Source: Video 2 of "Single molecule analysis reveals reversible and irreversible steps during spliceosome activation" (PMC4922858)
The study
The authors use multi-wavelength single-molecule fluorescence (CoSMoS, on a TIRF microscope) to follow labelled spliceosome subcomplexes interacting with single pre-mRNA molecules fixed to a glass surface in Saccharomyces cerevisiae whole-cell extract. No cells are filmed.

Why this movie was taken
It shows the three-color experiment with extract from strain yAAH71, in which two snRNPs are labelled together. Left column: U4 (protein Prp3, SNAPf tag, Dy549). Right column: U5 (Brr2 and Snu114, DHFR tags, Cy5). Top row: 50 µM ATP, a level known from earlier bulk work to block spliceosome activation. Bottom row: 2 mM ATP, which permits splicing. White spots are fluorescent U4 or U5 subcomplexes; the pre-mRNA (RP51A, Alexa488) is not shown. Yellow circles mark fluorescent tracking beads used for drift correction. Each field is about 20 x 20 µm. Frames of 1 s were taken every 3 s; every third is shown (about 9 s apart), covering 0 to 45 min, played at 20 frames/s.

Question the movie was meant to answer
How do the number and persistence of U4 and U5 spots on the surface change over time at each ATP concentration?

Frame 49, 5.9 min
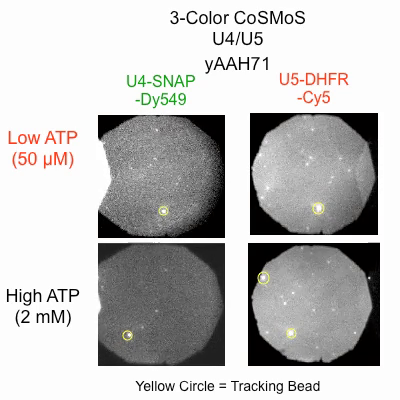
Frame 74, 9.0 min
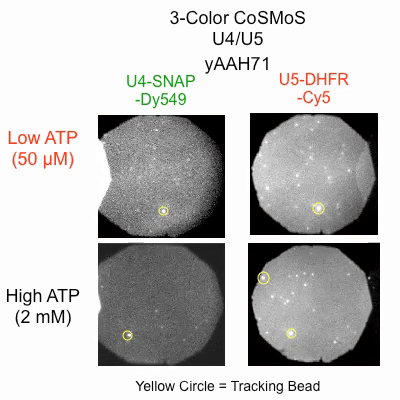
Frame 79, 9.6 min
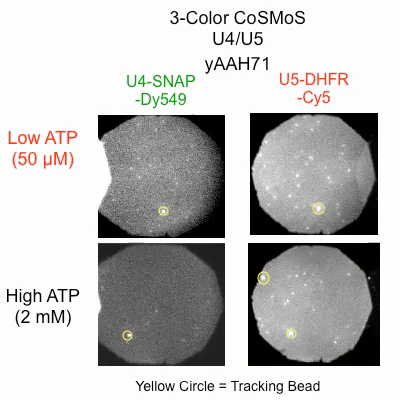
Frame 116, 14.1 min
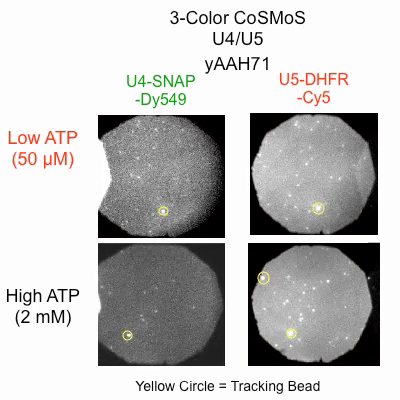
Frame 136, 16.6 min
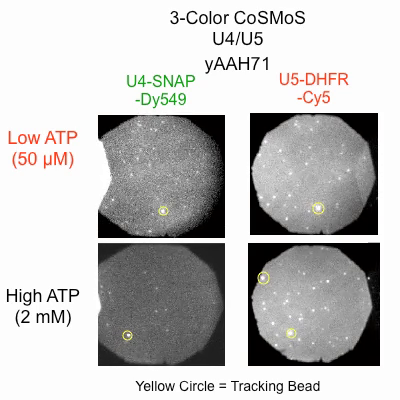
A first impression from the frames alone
Whole tri-snRNP loss may run at a similar rate at both ATP levels, with ATP mainly adding a faster U4-release exit. Seen and counted in the notes: of joint arrivals whose end was seen, U4 left first in 100 of 125 at high ATP, and U4 and U5 left together in 48 of 64 at low ATP; median U4 stays were about 45 s and nearly 3 min. Inference: treating the exits as competing first-order steps, whole-particle loss is at most about 0.2 per minute at high ATP and about 0.2 per minute at low ATP, while U4-first loss differs by roughly tenfold. Low ATP would then not make docking less stable; it would remove the competing forward step, so discard becomes the usual end. High-ATP pairs that leave whole (for example just above the centre and near the right edge around 15 min, and near the bottom at about 33.1 min) show that discard also competes when splicing is allowed. The dwell times are not single-exponential and very short visits are missed, so a real ATP effect on discard is not excluded.

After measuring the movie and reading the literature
Similar particle-loss rates come from coarse frame spacing
In this thinned-out movie, splicing particles leave the surface whole at about the same average rate at low and high ATP, most likely because the movie skips nearly all of the few-second visits through which, by the paper's full-speed data, high ATP speeds up whole-particle discard.

First, what could not be tested: the original 3-s recordings and pre-mRNA positions are not in the movie, and no other movie shows U4 and U5 together.

The tri-snRNP brings U4 and U5 to the pre-mRNA together. It can leave whole (discard) or release U4 first (activation). The first reader proposed that discard runs at about one rate at both ATP levels, with ATP mainly opening the U4 exit.

The counts broadly reproduce. After removing duplicates, correcting drift and registering channels, I found 110 joint arrivals at low and 122 at high ATP, against 0-3 at shifted positions. U4 left first in 90 of 118 observed endings at high ATP; both left together in 61 of 102 at low ATP. Pooled whole-loss hazards are 0.134 and 0.120/min, ratio 0.89 (0.44-1.75), while U4-first loss differs more than tenfold.

The inference does not hold. A constant rate is wrong: at low ATP the whole-loss hazard falls from 0.3/min in the first two minutes to 0.03/min after eight. High-ATP pairs rarely live that long, so pooled averages compare different ages.

The movie also keeps only every third image. In the 3-s data, about 60% of high-ATP whole losses belong to a class near 4 s, not detected at 50 µM. About 3% of such visits would last two images here. Passing the paper's fits through this sampling turns 0.41 and 0.11/min into 0.14 and 0.09/min, and cuts the high-ATP whole-loss share from 36% to 17%; I measured 16% (19/118). The fit is not perfect: low-ATP whole loss is somewhat higher here than simulated, and U5-first endings (27/102) exceed the paper's 6%. Still, the reader's refutation criterion is met by the published data, roughly fourfold with wide error, and the wash test points the same way.

The paper already states that discard and U4 release compete and that ATP stimulates both. It also notes that the slower whole-loss components resemble each other, the part of the finding that survives.

One narrower idea remains: ATP-driven discard may act mainly in the first seconds. Matched for age, whole loss in this movie is not higher at high ATP: 0.58 (0.31-1.00), or 0.50 with 3 of 19 doubtful losses removed. But relabelling the high-ATP U5-first endings as whole losses gives 0.81 (0.48-1.34), survivors are a selected group, there is one field per condition, and the wash shows that old complexes can be removed quickly. Which ATPase acts is untested. Age-matched hazards from the original recordings would settle it.

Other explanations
(1) One ATP-independent discard rate, ATP only opening the U4 exit (about 7%). For: crude ratio 0.89 with CI including 1, and one sensitivity case with age-matched ratio 0.81 (0.48-1.34). Against: hazard falls about tenfold with age at low ATP; the 4-s class; the wash. (2) ATP-driven discard confined to the first seconds, with pairs that survive about 20 s no faster to leave whole at high ATP; this can be true together with the main explanation. For: age-matched 0.58 (0.31-1.00), 0.44 (0.16-0.94) beyond 0.5 min but on only 9 high-ATP losses; the fits give 0.17 against 0.41/min at 0.5-1 min. Against: the wash removed old, stable complexes quickly; high-ATP survivors are selected; one field per condition; the 0.81 case. (3) Dye loss or detection error as main cause (about 5%). Against: joint loss needs coincident bleaching; no bleaching effect at two laser powers; injections. For: U5-first at low ATP is 27/102 against the paper's 6%, so the weaker low-ATP U4 signal or U5 dye steps (seen) shift some labels. (4) Off-target binding (under 3%): shifted controls 0-3, paper control 3×10^-4 per AOI per min; pre-mRNA sites are not visible in the movie.

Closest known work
PMC4922858 (source; opened): same experiment, same four exits, same competition between discard and U4 release; differs in concluding from 3-s data and a wash that whole loss is much faster at 2 mM. What it leaves: an age-matched competing-risk comparison. PMC4935976 (passages opened): ATPase-dead human Prp28 stalls a pre-B complex with loosely bound tri-snRNP; a related labile early state, no exit rates. PMC8149812 (passages opened): Npl3 activates Prp28, mentions proofreading only. PMC3632134 (Prp28 proofreading) was not available. PMC6274647: search abstract only.

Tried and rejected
The first high-ATP fit (x scale left near 1, 16% colocalization) was replaced after a wider scale search (x scale 0.85, 52%). Thresholds, gap closing, minimum length and tolerance were varied. All 19 high-ATP joint losses were viewed; 3 were badly bounded and were dropped in a sensitivity run. The reader's example near the bottom at 33.1 min matched no joint loss in my list; the nearest in time is 31.5-32.7 min, elsewhere. The reader's two examples around 15 min may correspond to losses ending at 14.1-14.4 min. Video 1 cannot separate exits.

